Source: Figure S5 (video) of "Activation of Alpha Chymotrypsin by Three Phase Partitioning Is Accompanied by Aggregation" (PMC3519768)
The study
The authors treat a purified enzyme, the protease alpha chymotrypsin, by three phase partitioning (TPP): mixing its solution with ammonium sulphate and t-butanol so that protein precipitates as a layer between two liquid phases. They redissolve and dialyse the precipitate, then compare its activity, structure and particle size with untreated enzyme.

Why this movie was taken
It is one of four nanoparticle tracking analysis (NTA) videos: untreated enzyme, and enzyme from TPP at 55%, 65% and 75% ammonium sulphate saturation. This is the 75% sample. There are no cells and no fluorescent marker. The solution, passed through a 0.22 µm filter, is in the viewing chamber of a NanoSight LM10 at 25°C. Single greyscale panel: bright spots are light scattered by particles too small to be imaged directly, so spot size is not particle size. NTA estimates size from how far each spot moves. Methods state 10 s measurements; the playback rate, frame interval and scale are not given.

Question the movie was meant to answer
How do the particles in this preparation move in solution, and what does that motion suggest about their size compared with the other preparations?

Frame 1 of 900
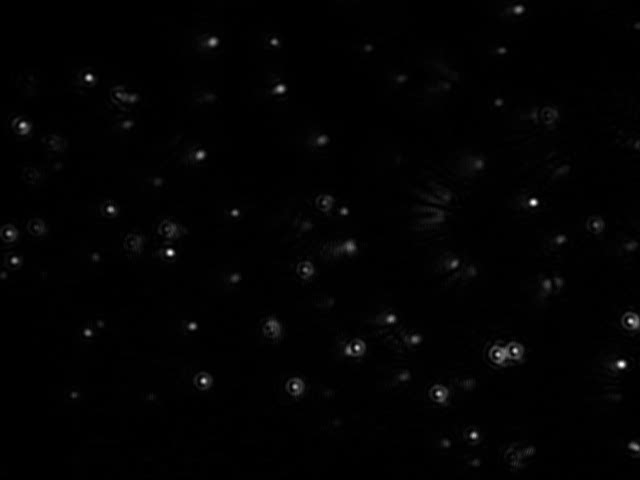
The system is a solution of chymotrypsin that was precipitated by TPP at 75% ammonium sulphate saturation, then redissolved and dialysed. Chymotrypsin is a compact serine protease of about 25 kDa and only 4-5 nm across, and it is known to self-associate reversibly. Single molecules scatter far too little light for this method, so the several dozen scatterers visible here are probably protein assemblies, although filter-passing contaminants or nanobubbles cannot be excluded. Any dissolved monomer, possibly most of the enzyme, would go unseen. In TPP, sulphate withdraws water from the protein surface while t-butanol helps drive proteins together; some of those contacts may survive redissolving, or the molecules may re-associate afterwards.

Water molecules constantly buffet each particle, and by the Stokes-Einstein relation smaller particles diffuse faster at a given temperature and viscosity. The movie therefore probes hydrodynamic size through random steps, once any shared drift is removed.

At this moment the particles are dispersed, mostly well separated, with no large clump or network. Their brightness varies widely, which fits mixed sizes but also different depths, since the ringed ones lie out of focus. Two neighbours with touching rings may be bound or merely passing; only their later motion can tell. One frame gives no size.

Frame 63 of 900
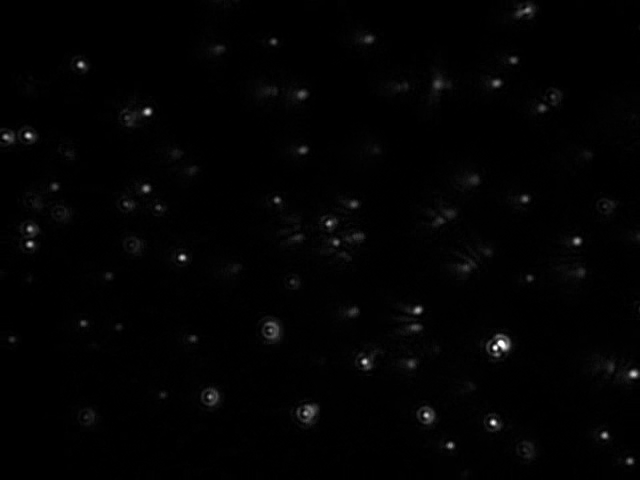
The particles are diffusing. Solvent molecules push each one independently, so neighbours take differently directed, irregular paths: several in the lower half move downward, one near the upper left moves upward, and the compact spot left of centre travels mainly rightward. One bright ringed particle ends almost where it began. This scatter argues against strong common flow, though a small drift could be hidden in it. Unequal displacements do not yet mean unequal sizes, because identical particles also take random steps of different length. Changes in brightness probably reflect movement in depth and interference between nearby scatterers.

The close pair keeps changing its spacing and orientation, overlapping and then resolving again. Centres resolved this far apart are unlikely to belong to one compact assembly that passed a 0.22 µm filter, so a rigid dimer looks unlikely, but weak association remains open. Near the left edge, one bright spot resolves into two that move apart, probably particles that had overlapped in projection, though dissociation is possible. No lasting aggregation is evident.

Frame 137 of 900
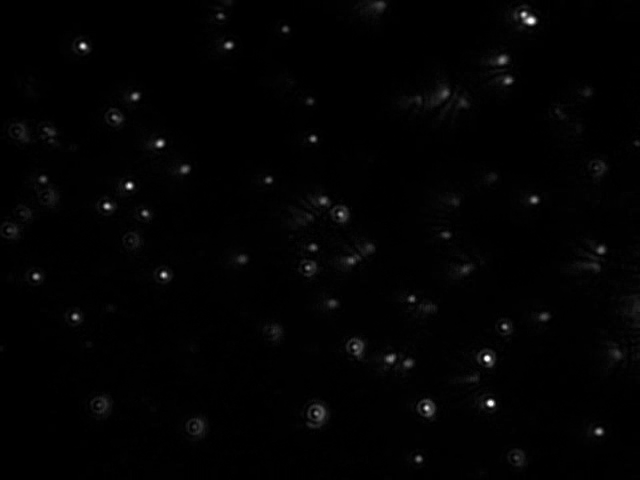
Diffusion separates the two bright particles that stayed close in the lower right: they still overlap soon after the last note, then part into two independently moving scatterers several times farther apart. That strengthens the case for a chance encounter or weak, reversible contact over a stable dimer. Another pair, near the left edge, also spreads apart. Above the lower centre, a particle comes into view beside a ringed one, then leaves it and approaches the next neighbour without visibly sticking. Chymotrypsin assemblies, if that is what these are, show no lasting association here.

Random solvent collisions remain the simplest driver. The compact spot left of centre, probably the one that had moved right, now ends farther left, so its motion is not steady flow. Another particle in the lower half moves clearly downward.

One ringed particle below the centre does not share this wandering. It flickers repeatedly, brightening and dimming up to about tenfold, yet its average position has not shifted since the start, while a free neighbour would typically have wandered more than a ring's width. Being ringed is not the reason, because other ringed particles diffuse as fast as compact ones. It is probably held at a chamber surface, and its flicker may come from tumbling on the spot, small changes in depth or interference.

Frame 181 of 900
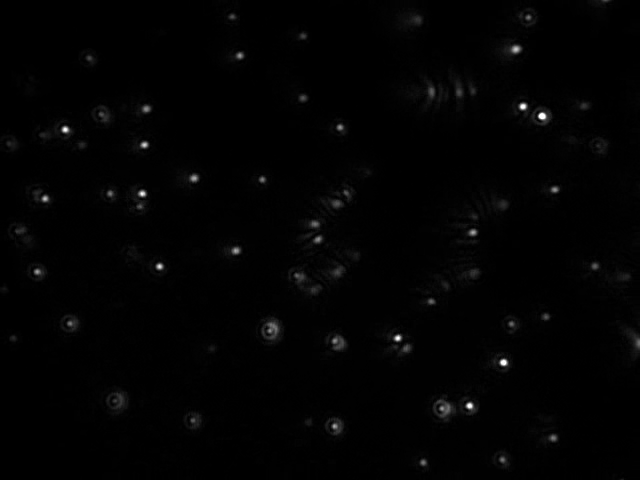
The scatterers keep diffusing and keep meeting, but no encounter produces a demonstrable lasting complex. Below the centre, two neighbours draw together into one elongated spot, then separate again and change their relative orientation. They stay close, so weak attraction is possible, but passing at different depths explains this equally well. Near the lower right, two bright particles more than halve their separation, then linger side by side without merging.

In the upper right, a close pair gives way to a single dim, ringed scatterer. Fusion is unlikely, since a merged assembly would usually scatter more; one particle probably left the visible depth. Below it, a faint ringed particle brightens almost in place, which fits movement toward focus better than growth.

Several upper-field particles shift rightward while one in the lower right makes a long leftward excursion with vertical reversals. Slight local drift may therefore be superimposed on diffusion, and size estimates need it removed.

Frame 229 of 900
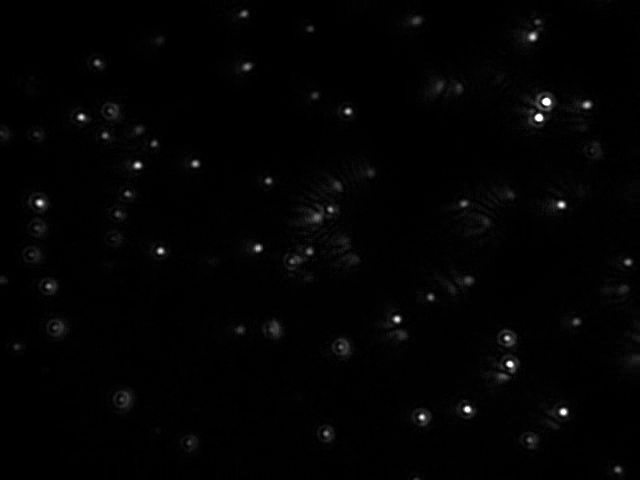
The particles remain dispersed while diffusion keeps bringing neighbours together and apart. The clearest test is a new bright pair in the upper right, made of the ringed particle that brightened there and a neighbour that arrived beside it. Its members converge until they share one elongated, very bright spot, then part again with their line of centres turned from nearly horizontal to nearly vertical. Overlapping light explains that brightening without fusion, so this was a passing overlap or a brief, reversible contact. The lower-right pair that had lingered side by side also drifts apart, weakening the case for attraction there, and a tight group toward the left spreads into a loose row.

Two observations leave association open. The pair below the centre overlaps and re-resolves again, and both members shift upward together while a nearby particle barely moves; weak attraction is possible, but so is coincidence. At the left edge, two neighbours end as one brighter spot, and only later separation would exclude binding.

A ringed look does not mark a large particle. So far, ringed particles diffuse as fast as compact ones, so the rings report depth. The exception is the flickering ringed particle below the centre, which still keeps its place.

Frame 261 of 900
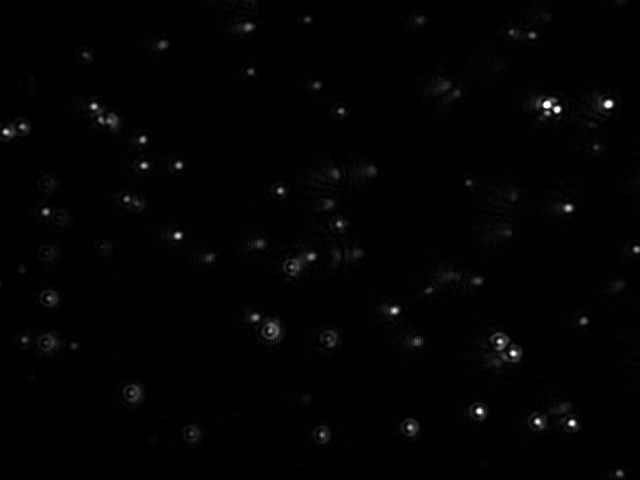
Diffusion now settles two encounters left open earlier, and both separate. At the left edge, the single brighter spot resolves into a faint ringed particle and a brighter one below it that keep moving apart, so any binding there was brief. Below the centre, the pair that had shifted together overlaps once more, then steadily separates to more than twice its earlier spacing. Attraction is not needed to explain either meeting.

The bright upper-right pair revises the last note: its members did not simply pass. They stay close, turn from a nearly vertical to a nearly horizontal line of centres, and draw together again. Random return is common in diffusion, but weak association is possible. In the lower right, two ringed particles approach until their rings touch, while a dim companion remains beside one of them; proximity alone shows no binding.

Elsewhere, several ringed particles make only small net shifts in differing directions, so diffusion still outweighs any common drift.

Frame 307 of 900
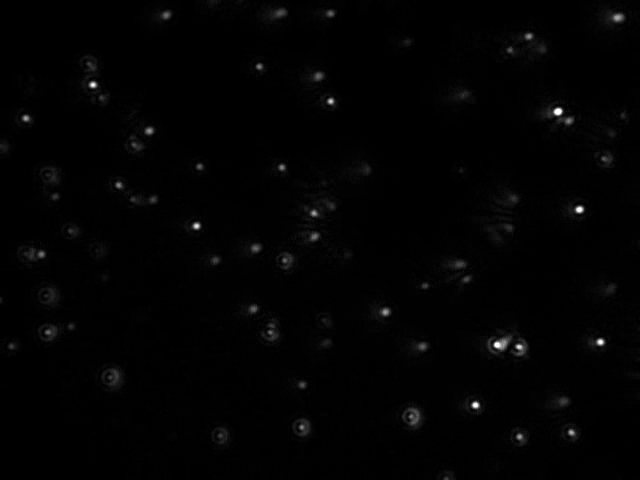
Diffusion continues to exchange and rearrange the particles without building a stable larger assembly. The two lower-right ringed particles overlap into one bright spot, resolve, blur together and resolve again. That rules out irreversible fusion, but they remain neighbours throughout, so weak reversible attraction remains possible alongside coincidence in projection. The bright upper-right pair becomes one intense scatterer with a dimmer, shifting companion; since a third faint particle was already beside them, I cannot tell whether one member dimmed or two now overlap. Their persistent proximity keeps association open.

The left-edge neighbours separate clearly, and two particles near the bottom left move in opposite directions, again arguing against dominant flow. The bright particle at the far right fades while a faint one below it brightens into a ringed spot almost in place, and another bright particle appears at the upper-right corner. This turnover probably reflects movement through depth and across the field edges, not growth or dissolution.

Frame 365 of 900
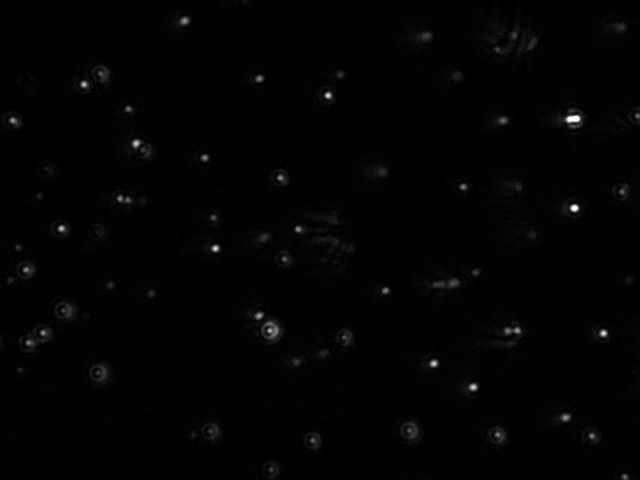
Diffusion is still bringing the scatterers together and apart, and this interval resolves the doubt about the bright upper-right pair. The intense scatterer and its dim companion become two comparably bright particles, then draw into one elongated spot with both members still suggested inside. They have not fused, but staying together this long keeps weak, reversible attraction possible, alongside repeated chance return. One member dims and rebrightens sharply on the way, so brightness here probably tracks depth and interference rather than added protein.

The lower-right neighbours separate to roughly twice their spacing, then close again while dimming, as expected for independent motion but not for a rigid dimer. Toward the upper left, a bright particle and a ringed one overlap and then resolve with their left-right order reversed. At the left edge, a ringed particle and a compact one share one bright spot, but the compact one then emerges above it and soon stands clear, so no lasting bond formed there either. Dispersed particles still dominate, without visible net aggregation.

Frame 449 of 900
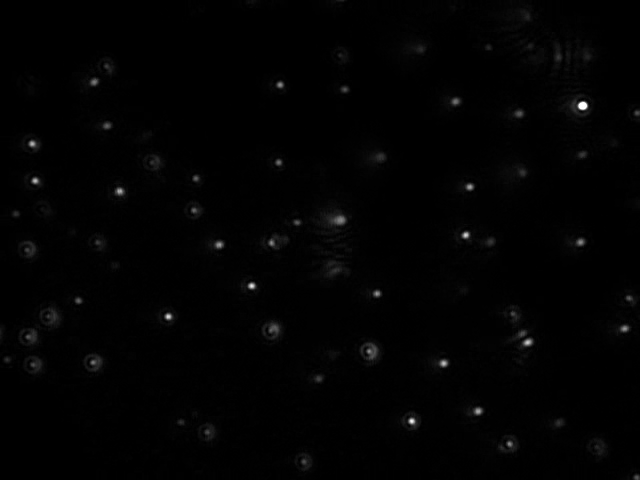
Diffusion finally parts the bright upper-right pair, weakening the case for attraction I kept open in the last note. Its elongated spot resolves into two bright particles, which turn side by side; afterwards one intense scatterer remains, with a dimmer one drifting away below it to several times the original spacing. Their identities are not certain across that dimming, but opposite brightness changes fit movement to different depths better than protein passing between them.

Other encounters also reverse. The left-edge ringed neighbours overlap in one bright spot, then re-separate one above the other. A close pair in the lower right briefly merges, then resolves into a ringed particle above a compact one.

Below the centre, a compact particle leaves its bright ringed neighbour and moves upward, while that neighbour stays fixed. It has kept its place since the start and its displacement does not grow with time, so it explores a small fixed region instead of diffusing. Large size cannot explain this: the bound on its mobility is over a hundredfold below that of its neighbours, which would require a particle far too big to pass the 0.22 µm filter. Attachment to a chamber surface is the likely cause. Its repeated flicker could come from a tethered, irregular assembly turning, since rotation of elongated or flat particles is known to make scattered light flicker [PMC5543194].

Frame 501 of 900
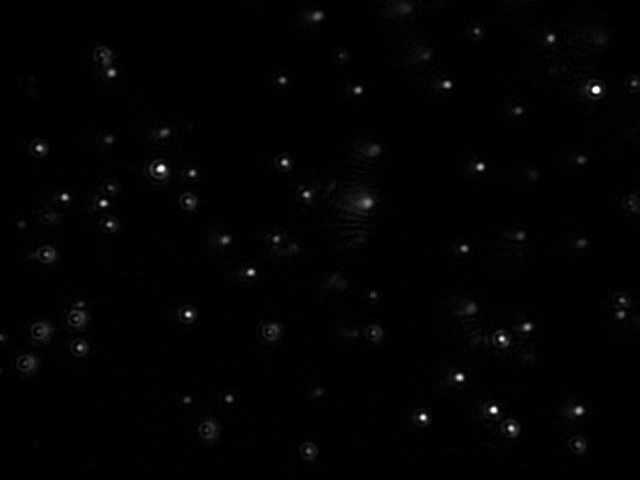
Diffusion again produces encounters that undo themselves. In the left half, a compact particle meets a second one, the two become one very bright spot, and then they part one above the other, so overlap or brief contact suffices. The lower-right ringed and compact neighbours close up and then ease apart, while their line of centres turns by roughly a right angle. The bright upper-right scatterer and the dimmer one below it do not rejoin.

Near that left-hand meeting, a faint ringed particle becomes intensely bright with little displacement. Movement into focus is likely, but a neighbour overlapped it on the way, so association needs a later separation to be excluded.

Two ringed particles below the centre now contrast: the left one keeps its place and flickers several times, while the brighter one to its right shifts upward and fades, so it was not firmly attached. The right one shows what a free ringed particle does. The left one is immobilised, probably at a chamber surface, and should be excluded from sizing.

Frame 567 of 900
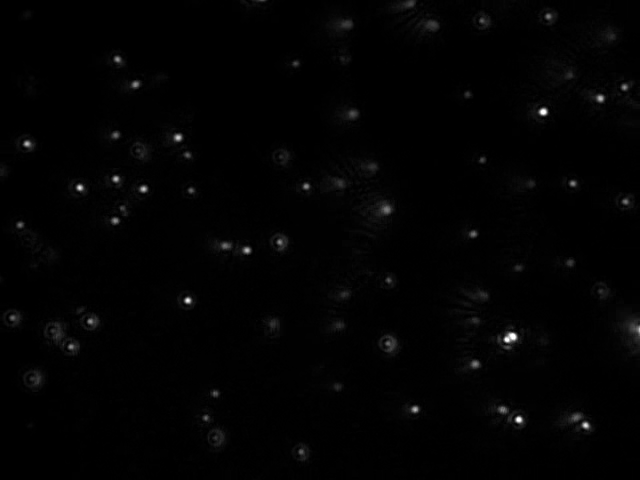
Diffusion settles the encounter left open in the last note: the intensely bright scatterer in the left half resolves into at least three. One compact particle shifts upward and another downward, while a faint ringed one stays nearly in place between them. Overlapping light therefore accounts for the brightening, and no lasting complex formed.

The immobilised ringed particle below the centre flares at least five times, briefly, without displacement. Added protein would not come and go so quickly; turning of a tethered, irregular assembly, small depth changes or interference is likelier.

In the upper right, the brightest scatterer dims while a neighbour to its left brightens as it moves rightward, so intensity is an unreliable label for size or identity.

In the lower right, two bright particles converge and now touch, and a second pair below also closes up. Only later separation would exclude binding. At the right edge, a compact particle reaches the border of the field and a broad, unsteady glow follows at about the same height. Its source is probably that particle or another strong scatterer just outside the field or focus.

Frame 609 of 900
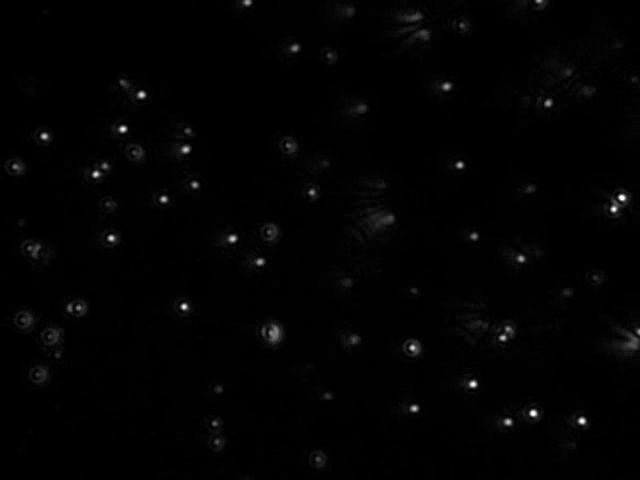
Diffusion gives mixed answers to the encounters left open. The two touching lower-right particles resolve into a ringed scatterer and a compact one, then close again with their line of centres turned nearly vertical. They are not a rigid dimer, though weak attraction remains possible alongside chance return. Stripes and lobes as they overlap fit interference between their scattered light, not a change in assembly shape. Below them, one pair eases apart, its spacing growing by roughly 40%. In the other, one member is lost from view while the brighter one persists; defocus is likelier than fusion, but binding is not excluded.

Near the right edge, a particle brightens sharply as it moves toward the edge and ends beside a bright neighbour, opening a new encounter.

Below the centre, the left ringed particle flickers through several more flares without displacement, while the right one wanders sideways by more than a ring's width. The right one is therefore mobile. The left one behaves as an attached particle, because no free scatterer that passed the filter would be this immobile.

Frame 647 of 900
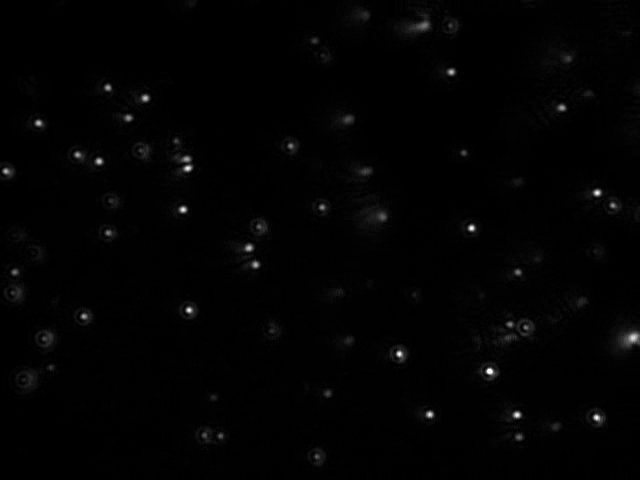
Diffusion opens several encounters left earlier and starts new ones. The pair near the right edge turns its line of centres by roughly a right angle and ends slightly farther apart, no longer overlapping, so it is not a rigid dimer. The lower-right ringed and compact neighbours resolve and turn again, but then hold nearly constant spacing side by side. Their persistence keeps weak attraction possible alongside chance proximity.

Toward the left, two particles blur almost into one, reappear one above the other, then separate clearly, so no lasting bond formed. Just to their right, another particle moves upward and ends close beside a neighbour; this new contact is still untested.

Below the centre, the left ringed particle flickers several times and happens to be very faint at the end, still without moving. Its brightness cannot report its size, and wall attachment remains the best explanation for its immobility. The right one moves leftward, confirming that it is mobile. No net aggregation is visible.

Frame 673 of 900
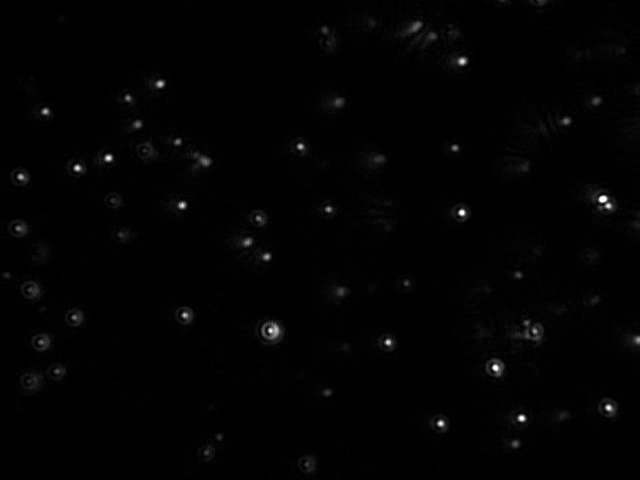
Diffusion turns the encounter near the right edge into a close meeting. Its two members converge into one elongated bright spot, resolve, and revolve about each other, but end almost touching. They have not fused, and their changing spacing rules out a rigid dimer; weak attraction remains possible alongside chance return. The lower-right ringed and compact neighbours stop keeping a constant spacing: the ringed one moves away, then returns until their images touch, as two separately diffusing particles could.

Below the centre, the attached ringed particle flares again, still without moving, and between two bright moments it dims to about a third within a few frames. This is its usual rapid flicker, reaching peaks it has shown before. Growth by protein addition could not reverse so fast; turning of a tethered, irregular assembly, a small change in depth or interference is likelier.

Toward the left, two bright neighbours blur together and dim, opening a new test. Below and to their right, another close pair eases apart. No net aggregation is evident.

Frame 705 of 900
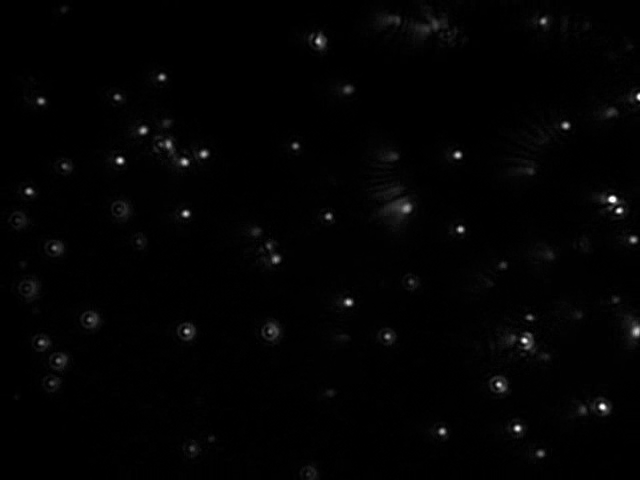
Diffusion separates one tested pair and leaves another unresolved. The two bright neighbours toward the left that had blurred together now stand apart as two compact particles, so no lasting bond formed. The pair near the right edge blurs into one elongated spot, resolves, and turns from vertical to side by side to oblique. Its members have not fused, but their continued closeness still allows weak attraction.

In the lower right, a third scatterer appears beside the ringed particle and is then lost in its image, while the compact neighbour ends clearly separate above. That disappearance could be overlap, defocus or binding. New encounters form just left of the separated pair and near the top, where two particles end as one bright spot.

The attached ringed particle dims, then flares and dims several more times without displacement, each change taking only a few frames. Brightness that goes both ways this fast argues against growth by added protein and fits a tethered particle turning or shifting slightly in depth. No net aggregation is evident.

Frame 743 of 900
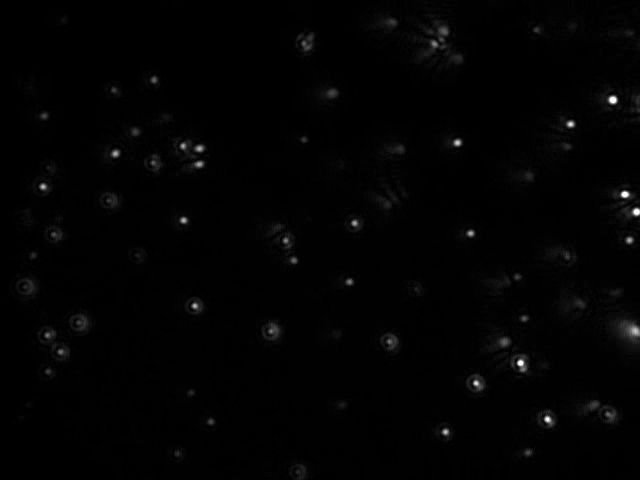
Diffusion answers most of the open encounters with separation. In the lower right, the scatterer lost in the ringed particle's image reappears and moves off up and to the left, so overlap or brief contact suffices. Nearer the right edge, a bright ringed particle and its dim neighbour merge into one lobed image, then part again. The bright one ends fainter, probably because of a depth change. The pair near the right edge eases apart, weakening the case for attraction there.

The crowded left-hand encounter resolves into a ringed particle and another that moves rightward. Beside it, two compact particles share one bright spot, then separate, one above the other. The upper spot briefly shows two members before they overlap again; they have not fused, but weak association remains possible.

The attached ringed particle keeps flickering without displacement, while a free ringed one to its left climbs by about a ring's width. The two look alike, so the contrast supports wall attachment and not size. No net aggregation is evident.

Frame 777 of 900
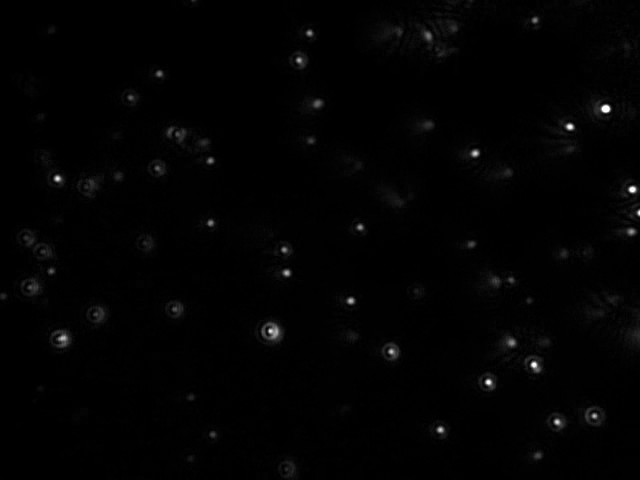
Diffusion pulls apart the upper encounter left unresolved: its overlapping members become a compact particle above a ringed one, clearly spaced, so no lasting bond formed. The crowded left-hand group also loosens, although its ringed member still shows two touching lobes. New tests open. Toward the lower left, two ringed neighbours overlap, resolve briefly side by side, then blur together again; they have not fused, but weak attraction remains possible alongside chance return. Near the left edge, two other ringed particles draw close. In the lower right, a ringed particle's dim companion is lost from view, through defocus, overlap or binding.

The attached ringed particle nearly vanishes and rebounds, with several bright flares, still without displacement. Reversal this large fits turning or a small depth change of a tethered particle, not gain and loss of protein. The broad glow at the right edge weakens unevenly, flickering off and on before ending faint, probably because its source moves in and out of the illuminated depth or the field. No net aggregation is evident.

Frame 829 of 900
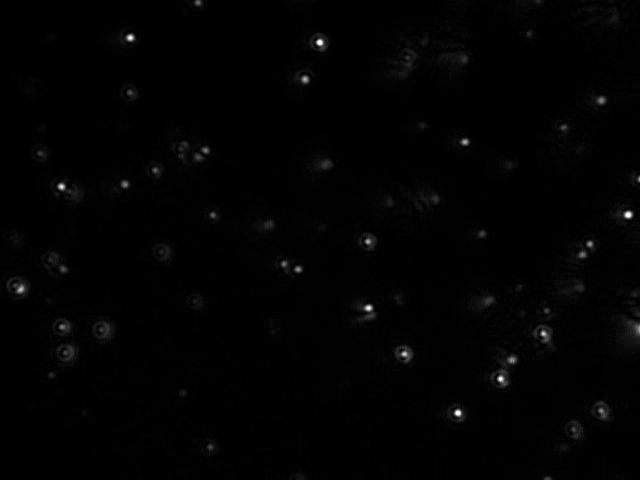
Diffusion separates two pairs left open in the last note. The lower-left ringed neighbours resolve side by side, overlap, then part one above the other, so no lasting bond formed. Near the left edge, the other ringed pair spreads apart, and one member appears to meet a compact neighbour instead. In the lower right, a compact particle touches a ringed one, leaves it, and ends against the next ringed particle, showing how partners exchange without sticking. The pair left of centre, below mid-height, nearly merges and turns from vertical to side by side. The left-hand group tightens again, so weak attraction remains possible there.

The attached ringed particle keeps its place through several flares, then almost vanishes at the end. Earlier rebounds make turning or a depth change likelier than dissolution, though detachment is possible. The right-edge glow flickers on and off and is strong at the end, so its source had probably only moved temporarily out of the light or field. No net aggregation is evident.

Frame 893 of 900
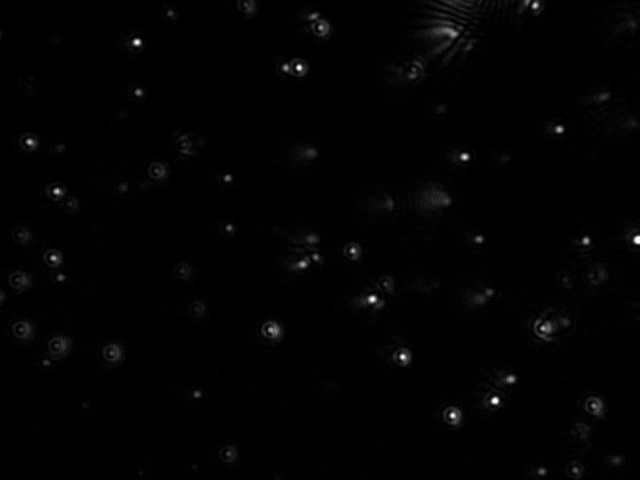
Diffusion keeps the particles dispersed to the end, and the attached ringed particle's near-disappearance proves reversible. It rebrightens within the interval in exactly its old place, which rules out the detachment or dissolution I left open. It has stayed at one point for the whole recording while its neighbours crossed much of the field, so attachment to a chamber surface is the best reading, and its flicker fits turning or small depth changes on the spot.

Most encounters loosen. The close pair near the right edge separates to more than twice its spacing, and a compact particle leaves the left-hand group, moving right and down. Near the top, one scatterer resolves into two that part, then draw close again. The pair left of centre turns but stays together, and the lower-right pair moves downward together while easing slightly apart, so weak attraction remains possible.

The right-edge glow comes and goes again, while fringes intensify near the top, probably interference around a bright, out-of-focus scatterer.

No net aggregation is evident over the recording. The free particles' mean-square displacement grows in proportion to time, as Brownian motion requires, and their common drift, about 50 pixels in all, is smaller than the roughly 70 pixels of random wandering. Absolute sizes would still need the scale and frame interval.

